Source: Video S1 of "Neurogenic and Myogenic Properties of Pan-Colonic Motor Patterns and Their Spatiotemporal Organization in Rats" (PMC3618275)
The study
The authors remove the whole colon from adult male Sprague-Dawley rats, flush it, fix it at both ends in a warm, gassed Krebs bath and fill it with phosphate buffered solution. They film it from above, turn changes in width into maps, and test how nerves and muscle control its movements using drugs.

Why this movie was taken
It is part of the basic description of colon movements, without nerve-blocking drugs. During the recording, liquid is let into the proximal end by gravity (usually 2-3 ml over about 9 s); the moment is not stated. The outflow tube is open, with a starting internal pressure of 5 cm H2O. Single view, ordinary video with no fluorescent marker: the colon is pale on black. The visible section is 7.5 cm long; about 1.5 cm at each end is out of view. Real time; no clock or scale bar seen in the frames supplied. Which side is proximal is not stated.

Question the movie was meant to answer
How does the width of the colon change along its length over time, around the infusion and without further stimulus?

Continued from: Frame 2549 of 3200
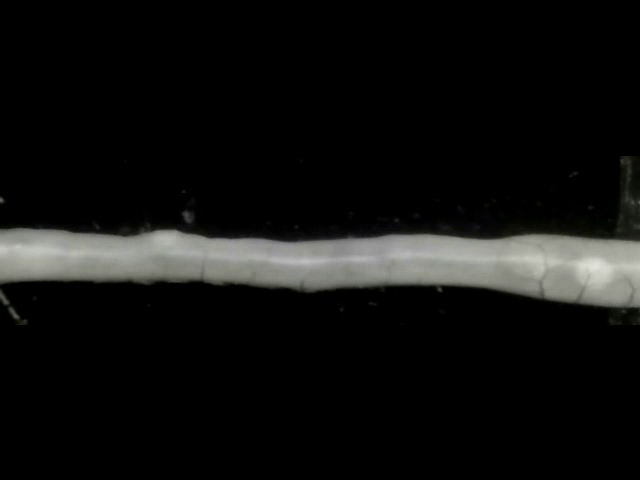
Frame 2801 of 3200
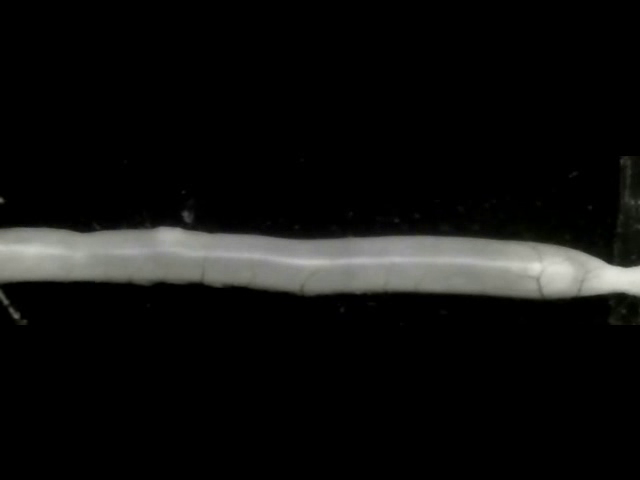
The distal circular muscle again contracts on its own after a long-distance wave has passed. First the middle fills and the distal pocket narrows, evening out the gut; the middle ends roughly a tenth wider. Then, from about frame 2675, the distal wall narrows gently, closes fastest by frame 2759 and keeps tightening, losing about 60% of its width and turning pale. The neck creeps 1-2 mm distally, while nearby vessels hardly shift, so circular squeezing dominates. The bubble-like body slips about 4 mm proximally past the vessels, mostly as the neck forms, so some contents are probably pushed backward.

The first wave was followed by the same sequence at a similar delay, suggesting that the distal contraction is a linked late phase rather than an unrelated local ring, although local pacing or refilling stretch could also time it. The constriction that opened the movie was probably the tail of an earlier such cycle. The upstream gut stays distended, with only shallow proximal dents about 100 frames apart, and no distension marks the infusion.

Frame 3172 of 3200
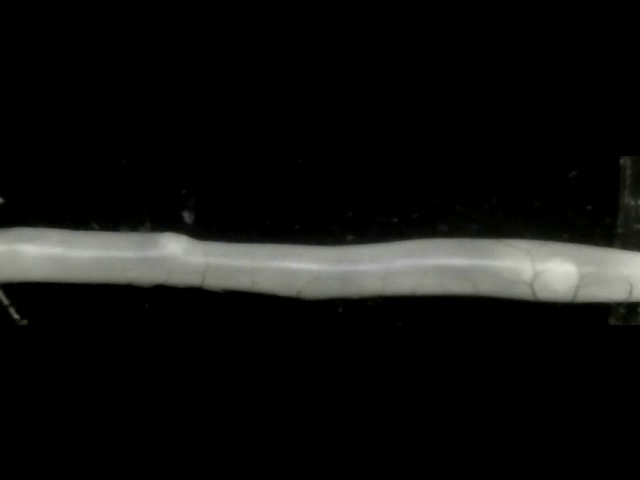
The distal circular muscle relaxes, returning the visible colon to a distended, almost quiescent tube. The neck gives way from its upstream side, its narrowest point slipping about 1-2 mm toward the distal edge by frame 2925. It opens in steps, tightening again near frames 2905, 2995 and 3075, roughly every 90 frames, as in the earlier distal relaxations. It holds much of its tone until about frame 2987, opens fastest by frame 3110, then levels off at roughly twice its tightest width. The wall loses its paleness and another vessel emerges, consistent with pressure stretching softening muscle on which a pacemaker rhythm still acts.

Just upstream of the middle, the gut becomes slightly narrower as the distal segment opens, and the bubble-like body moves about a millimetre distally past a vessel. Some fluid probably redistributes distally. Proximal dents fade but keep returning about every 100 frames.

This is the third distal relaxation, with roughly 1,300-1,400 frames between them; the first two preceded long-distance contractions. That strengthens the case for a repeating cycle, probably set by neural excitability, pacing and refilling stretch together. No third wave has begun, and no distinct distension identifies the infusion.

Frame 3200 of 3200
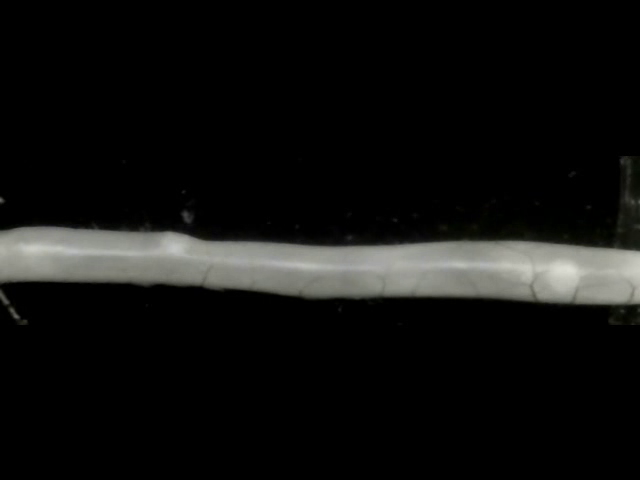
The visible colon stays distended and almost quiet to the end. The proximal edge narrows by only about 5% and pales barely at all, roughly 100 frames after the last faint proximal dent, so this is most simply the next shallow ripple in the same rhythm. An early sign of a third long-distance contraction cannot be excluded, but no neck forms or advances; the two earlier waves entered about 1,440 frames apart, and only about 1,160 have passed since the second. The distal edge fills by about 5%, probably as pressure keeps stretching its relaxing wall.

The middle keeps nearly the same width, but its vessels rise into view without moving along the gut. The wall is therefore rolling slightly about its long axis, not filling, probably through uneven longitudinal muscle tension or small pressure shifts. I should be cautious, then, about reading emerging vessels as stretch unless the width also grows. No distension marks the infusion.

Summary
The isolated rat colon alternates between filling and broad propulsive contraction. In similar rat colons, tetrodotoxin abolishes long-distance contractions but spares ripples, attributed to pacing by interstitial cells of Cajal (PMC11101669); neither nerves nor pacemaker cells are visible here.

A distal constriction relaxes in pulses by about frame 407. Circular muscle contraction enters from the presumed proximal end near frame 595, creeps until about frame 757, then sweeps distally as a sustained pale sleeve. It stalls near frame 979, about 1.4 cm before the visible far end, and relaxes by frame 1198 as ripples return every 90-100 frames. Some ripples travel distally from the proximal edge; others start near the middle and travel proximally, and the two sets end where they meet. The distal wall contracts separately from about frame 1315, holds until 1508 and reopens in pulses by about 2031.

A second wave enters near frame 2035, stalls near 2323 and relaxes by 2549. Another distal contraction follows (2675-2987), then reopens by 3172. The last frames show only slight proximal narrowing, probably another ripple.

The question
Partly answered. Without nerve blockers, colon width changes in three ways: two long-distance contractions narrow most of the visible length (595-979 and 2035-2323); shallow ripples run in both directions, clearest at frames 1060-1400; and distal contractions follow each wave, with pulses about every 100 frames as they reopen. Between them the gut is wide and nearly even. The waves enter about 1,440 frames apart; the frame rate is not given, so I leave times in frames.

The movie does not show how infusion changes this. Estimated from width, the visible section holds about 2.3 ml including wall, loses about 1 ml in each wave, and never rises suddenly by even 0.2 ml while at rest, so a retained 2-3 ml infusion is not seen. It may precede the clip, pass straight through, or be mixed with refilling after a wave, which can also come back from the outflow. Direction is inferred from wave travel, and both gut ends are hidden.

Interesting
First, in the distal half, paling leads closing by about 10-15 frames (frame 876), but near the middle in the second wave the two begin together. Muscle may develop tension before it can shorten against fluid where the gut ahead is fullest. I am only moderately sure, as lighting and wall angle matter. Pressure or calcium recording alongside width would test it.

Second, both waves stall within a millimetre of the same place, and a distal contraction follows after a similar delay. The distal colon may have different excitability or be under inhibition until late. The limit is probably not fixed: in Videos S2 and S3, apparently of the same colon, waves run about a centimetre farther. Filming the hidden end, blocking nitric oxide synthesis and adding tetrodotoxin would test local control.

Third, the sleeve bows sideways as vessels ahead shift distally, then partly straightens (frames 827-946, 2192-2311). Circular squeezing may lengthen the wall until longitudinal muscle tension rises. I am moderately sure of the lengthening; the longitudinal role is a guess. Tracking wall marks with separate force recordings from each layer would test it.

